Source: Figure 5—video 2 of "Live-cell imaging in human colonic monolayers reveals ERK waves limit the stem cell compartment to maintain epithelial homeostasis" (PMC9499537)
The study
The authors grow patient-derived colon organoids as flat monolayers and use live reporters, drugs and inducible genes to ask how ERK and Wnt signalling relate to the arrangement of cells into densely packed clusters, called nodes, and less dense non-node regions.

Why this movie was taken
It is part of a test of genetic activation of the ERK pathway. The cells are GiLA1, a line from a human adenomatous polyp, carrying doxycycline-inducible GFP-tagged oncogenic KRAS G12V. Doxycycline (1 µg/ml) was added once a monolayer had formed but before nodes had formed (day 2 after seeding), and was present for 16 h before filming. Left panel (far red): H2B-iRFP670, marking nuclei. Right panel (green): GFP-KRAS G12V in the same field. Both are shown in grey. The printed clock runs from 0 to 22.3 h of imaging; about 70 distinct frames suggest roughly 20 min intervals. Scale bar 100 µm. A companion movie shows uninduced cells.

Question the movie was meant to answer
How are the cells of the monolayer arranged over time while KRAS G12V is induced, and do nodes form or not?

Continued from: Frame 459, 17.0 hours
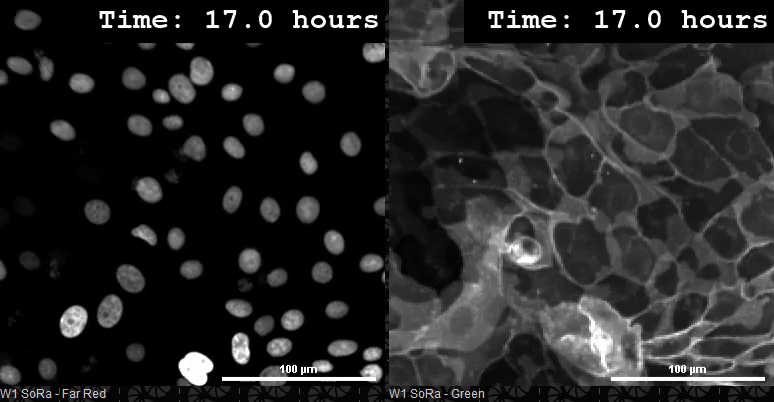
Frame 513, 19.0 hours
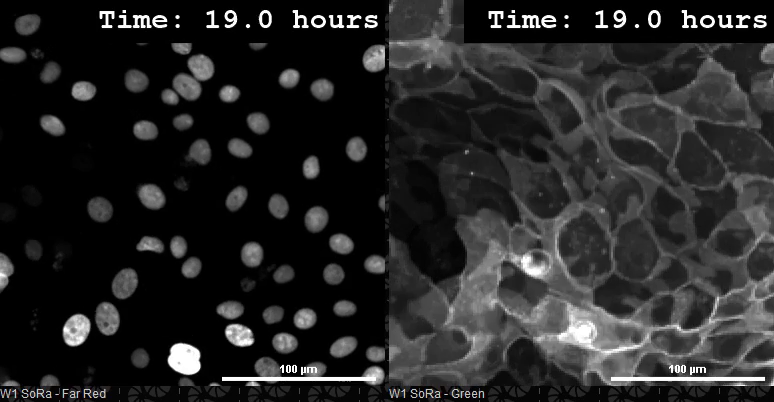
The sheet passes through another local mitotic lull, with no condensed chromatin in view for about 2 h, while its KRAS-GFP-rich cells keep changing shape. At the lower edge, the ring stands clear around its bright core again by 17.3 h and then persists, while the bright ridges beside it shift and lengthen, so they are mobile membrane folds rather than remains of the ring. Its cell shifts from a broad, ragged body to an elongated form, reaching farthest left at 18.3 h before partly withdrawing, probably through actin-driven protrusion and contraction. The coarse nucleus beside it recovers from a waisted upright bar to an oval and turns to lie obliquely, suggesting eased sideways compression.

The other ring moves about 10 µm down and right with its capping nucleus, whose concave side stays toward it, supporting continued mechanical coupling.

Lower-left nuclei now drift 5–6 µm downward instead of up-left, so flow direction still does not persist. The H2B-bright pair remains overlapped, but nuclei elsewhere stay spaced, with no node.

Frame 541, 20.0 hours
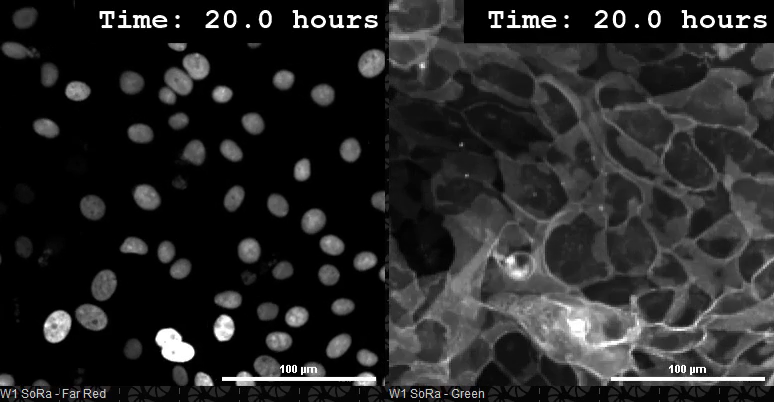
The KRAS-GFP-rich cell at the lower edge turns protrusive again. It spreads up and left from an elongated form into a broad, textured fan, and its GFP now fills much of the low-GFP area below the other ring. It has probably extended an actin-driven lamella over or under that neighbour. The coarse nucleus lies in a dark oval within this cell, moves about 11 µm and turns upright, so it is probably this cell's own nucleus or one it encloses, dragged as the body reshapes.

The very H2B-bright nuclei slide partly apart: their stacked outline becomes an oblique figure of eight, each with its own dark spots, probably nucleoli. This confirms two nuclei, overlapping reversibly rather than fused.

Lower-left nuclei, the ring and its capping nucleus move together about 11–13 µm left, reversing the ring's earlier rightward drift, while upper ones move about 3–5 µm. No chromatin condenses, extending the local lull to about 3 h. Nuclei elsewhere stay spaced, with no node.

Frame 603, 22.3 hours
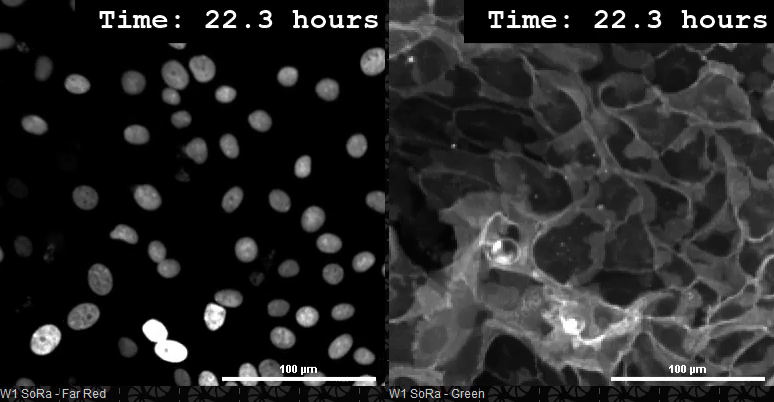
The sheet ends still spread, about 38 h after doxycycline was added, with no node. No chromatin condenses, so the local lull reaches about 5 h; this small field cannot tell cell-cycle slowing from chance.

The cells stretch the sheet rather than gather it: left-hand nuclei move about 5–11 µm left, several upper-right ones about 4–5 µm right, and central ones barely move. The GFP ring travels about 14 µm up and left in small steps, and its capping nucleus follows by about 10 µm.

The two very H2B-bright nuclei slide into end-to-end contact by 21.0 h, their centres parting from about 10 to 17 µm. Just below the ring, the sisters born at about 14 h, which had parted to about 27 µm, now touch at about 13 µm, so sisters can come back together, but only as a pair. The coarse nucleus moves about 9 µm toward its oval neighbour and flattens on that side, probably from compression, as its KRAS-GFP-rich cell partly withdraws its fan.

This fits sustained KRAS signalling opposing node formation, but needs the uninduced movie to show cause.

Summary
The adenoma cells form a cohesive epithelial sheet carrying GFP-KRAS G12V, a GTP-locked switch known to drive RAF–MEK–ERK signalling. GFP reports the protein, not ERK activity. KRAS already outlines the cells at 0 h, 16 h into doxycycline; its mean displayed signal roughly doubles by about 16 h and then nearly levels off, unevenly between cells.

The cells keep dividing. They round up, segregate chromosomes and usually respread, with many divisions from 0 to about 7.7 h, sparse mitosis until 12.3 h (one top-edge division at 9.3–10 h), renewed mitosis at 12.3–16.3 h and none visible after 17 h. One large, lobed cell divides three ways at 2.3–3.3 h.

Meanwhile the sheet flows and shears, with neighbours moving at different speeds and reversing direction, so movement never gathers cells into a cluster. From about 2.7 h, KRAS-GFP-rich cells repeatedly extend and withdraw broad fronts between or across low-GFP neighbours, probably through actin remodelling. The sheet ends spread, about 38 h after doxycycline.

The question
No node forms in this field. Nearest nuclei stay about 20 µm apart (median), and no nucleus has more than four others within 25 µm at any time sampled. About 50 nuclei are in view at both start and end despite roughly 25 mitoses, so new cells must leave the field, be lost or be offset by outflow. The tightest groups at 22.3 h are touching pairs, including the H2B-bright nuclei and sisters born at about 14 h.

The uninduced companion differs: it shows almost no GFP, its visible nuclei rise from about 110 to 170–180, and by about 17 h small, elongated nuclei pack into a ring-like node, with up to 12 neighbours within 25 µm. This supports KRAS G12V opposing node formation. It is not decisive, because the uninduced field began about twice as dense, each condition is one small field, and neither reports ERK.

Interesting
1. The three-way division (2.3–3.3 h) leaves clusters of lobed or fragmented nuclei. It probably reflects a polyploid cell with extra centrosomes; multipolar mitosis is known in tetraploid cells, more so when p53 is abnormal (PMC3208627). I am confident of the three-way split, less so of its cause, and KRAS need not be responsible. Centrosome and tubulin labels, karyotyping and uninduced controls would test this.

2. The GFP-rich ring persists all movie, deforms and re-rounds while the adjacent nucleus bends and recovers. Faint H2B lies inside it at first and fades by about 5 h, and the outer nucleus is crescent-shaped, as in cell-in-cell structures (PMC10907354). An engulfed, degrading cell is therefore more likely than a macropinocytic vacuole, although Ras promotes macropinocytosis (PMC4747341). The H2B signal is dim, so the identity stays uncertain. Dextran uptake, LAMP1 and three-dimensional imaging would distinguish them.

3. KRAS-GFP-rich cells form broad, changing fronts beside rounder, low-GFP cells (2.7–22.3 h). KRAS dose might set protrusiveness or sorting. I am moderately sure of the association, since GFP also makes thin protrusions easier to see. Mosaic induction with an independent membrane dye, an ERK reporter, and MEK or PI3K inhibitors would test it.

